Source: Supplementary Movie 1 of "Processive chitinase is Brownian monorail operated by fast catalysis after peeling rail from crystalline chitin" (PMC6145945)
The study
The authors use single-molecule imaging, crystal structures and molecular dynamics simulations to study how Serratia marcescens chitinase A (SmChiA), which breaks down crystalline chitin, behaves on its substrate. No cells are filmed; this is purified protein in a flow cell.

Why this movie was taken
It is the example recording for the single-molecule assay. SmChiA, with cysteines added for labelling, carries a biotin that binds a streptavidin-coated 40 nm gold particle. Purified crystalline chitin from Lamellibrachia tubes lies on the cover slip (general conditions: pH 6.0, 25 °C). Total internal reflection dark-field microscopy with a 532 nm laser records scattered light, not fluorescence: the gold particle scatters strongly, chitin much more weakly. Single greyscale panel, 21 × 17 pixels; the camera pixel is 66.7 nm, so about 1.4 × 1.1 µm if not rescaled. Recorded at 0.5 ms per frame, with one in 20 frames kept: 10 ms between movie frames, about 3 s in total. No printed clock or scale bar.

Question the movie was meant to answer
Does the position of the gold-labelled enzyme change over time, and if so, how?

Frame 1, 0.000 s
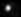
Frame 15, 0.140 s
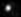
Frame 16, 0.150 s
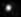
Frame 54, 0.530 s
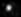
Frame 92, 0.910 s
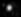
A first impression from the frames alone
The molecule passes through ordered states: loose hold, 26 nm jump, tighter hold, wait, then directed run. Seen/from notes: the label wobbles by about 4 nm, jumps about 26 nm within 10 ms at 0.150 s, creeps about 20 nm to 0.33 s, wobbles about three times less, then waits until about 0.63 s before running. Inference: SmChiA may first be held by its surface-binding domain and aromatic residues, slide to a free chain end, and thread it. Tightening would then mark threading and the wait would mark the first peeling. If so, the trace records the switch from surface binding to processive engagement in one molecule. Alternatives: the gold re-seated on its tether or touched the chitin. The jump also falls at frame 16 and the faint background pattern changes with it, including loss of a weak patch at the field edge. A video key frame or a brief stage or illumination shift is therefore a real competitor.

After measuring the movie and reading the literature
Enzyme label jumps 26 nm before its run
In one recorded molecule, the gold label on a chitin-eating enzyme wobbles loosely for 0.15 s, snaps 26 nm within 10 ms and steadies before the run; the published graph starts just after the snap, and the movie cannot show whether the enzyme moved or only its label did.

The tests that could tell enzyme from label (raw 0.5-ms frames, more landings, a still reference molecule, a singly linked enzyme) cannot be run from this file. The event is one jump in one molecule. It is real as movement of the spot; its cause is untested.

Seen. A chitinase must find a chain end and feed it into its cleft before walking. For 0.15 s this label stays in one place, wobbling by 3.6 nm along the later run axis, a level reached by 0 of 19 later windows. Between frames 15 and 16 it moves 26 nm, the only one of 300 intervals above 15 nm. It then creeps 20-25 nm with a time constant of 0.10 s, waits from about 0.35 to 0.6 s, and runs. The difference image is that of a displaced spot. The background does not carry the full displacement, although the same test recovers an injected shift.

Against simple readings. The wobble falls near the jump, not after the creep, but frames 13-21 fit about equally well as the moment. Before the jump, position and brightness are locked together (r = 0.92), and removing that mode leaves ordinary jitter. Yet that mode predicts only half the jump, and brightness soon returns while the position does not. Background brightness also follows position (r = 0.82), so interference or illumination may contribute.

Inferred. The gold is a 40 nm sphere coated with PEG and PEG-biotin, linked through streptavidin to an enzyme with two labelling cysteines. A new contact or linkage could both shift and steady it. I give label re-seating 45%, a real enzyme hop 27%, an instrumental or optical cause 18%, and the first reader's full threading sequence 10%.

In the paper. Fig. 2b is this molecule: it fits my track at an offset of 0.16 s with 1.2 nm residual, so it begins just after the jump. Creep, wait and run are plotted; wobble and jump are not, nor are they in the figures and passages I opened. The authors told reviewers that initial binding was outside their topic.

In print. The nearest work opened, on the cellulase TrCel7A, reports static holds, jumps above 10 nm and switching to runs; TfCel6B makes millisecond jumps under a trap. What remains new is the order of events in a single SmChiA molecule.

Test. In the raw frames of all landings, ask whether jumps with tightening precede runs more often than they occur in non-moving molecules, and repeat with one biotin per enzyme.

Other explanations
(1) Real enzyme hop: brief release or slide and rebinding 26 nm away, then a productive run (about 27%). For: lasting rigid displacement; such jumps exist in TrCel7A (>10 nm, 48.6 +/- 42.5 nm; 42.5% of them on landing). Against: does not explain the brightness-locked wobble. Includes chain peeling or folding as proposed for TfCel6B under a trap.
(2) First reader's full sequence, surface hold, slide, threading, wait for first peeling (about 10%). For: it ends in a run. Against: tightening is near the jump, not after the creep; the paper fits the creep as steps from t=0, so stepping may precede the 'wait'; 1 of 1 molecules only.
(3) Instrument or optics: stage or illumination disturbance, interference with static scatter, recording splice (about 18%). For: largest whole-frame change of the movie, background changes at the jump and background mean tracks x before it (r=0.82). Against: the background does not carry the full displacement in the test that recovers an injected shift; no periodic codec signature. A splice cannot be excluded.

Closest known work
PMC8390518 (passages opened), the nearest: TrCel7A with quantum dots; static binding, static-to-processive switching, jumps >10 nm read as release and rebinding. Same: hold, jump, run. Differs: a cellulase, sampled far more slowly, no wobble change reported in the passages read.
PMC11616356 (passages opened): TfCel6B in an optical trap; >10 nm displacements within milliseconds. Same: size and speed. Differs: load, no run-onset sequence.
PMC7029130 (passages opened): SmChiA; productive and non-productive binding counted as separate molecule classes.
PMC6145945 (source): same molecule, prelude cropped.
Abstract only: PMC6302141, PMC6978368, PMC4682103.
Left as new: only that, in one SmChiA molecule, a jump and a drop in label wobble lie just before the plotted run.

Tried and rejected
Codec key frame: no periodic signature. Full-field stage jump: rejected with an injected positive control; partial shift open. First background registration used a degenerate starting simplex and was replaced by a check. Fitting artefact: rejected by threshold centroids. Pure brightness flicker: shift plus scale explains 79% of the wobble mode, scale alone 28%. Jump as a larger swing of the wobble mode: rejected, predicts 11.8 of 24.3 nm. 'Creep too fast for the enzyme': rejected, run reaches 215 nm/s against 131 over the first 100 ms. Exact coincidence of tightening and jump: not resolved. Two-position hopping: no evidence in 15 points. Literature searches for SmChiA run initiation or gold-tether re-seating: no direct match.

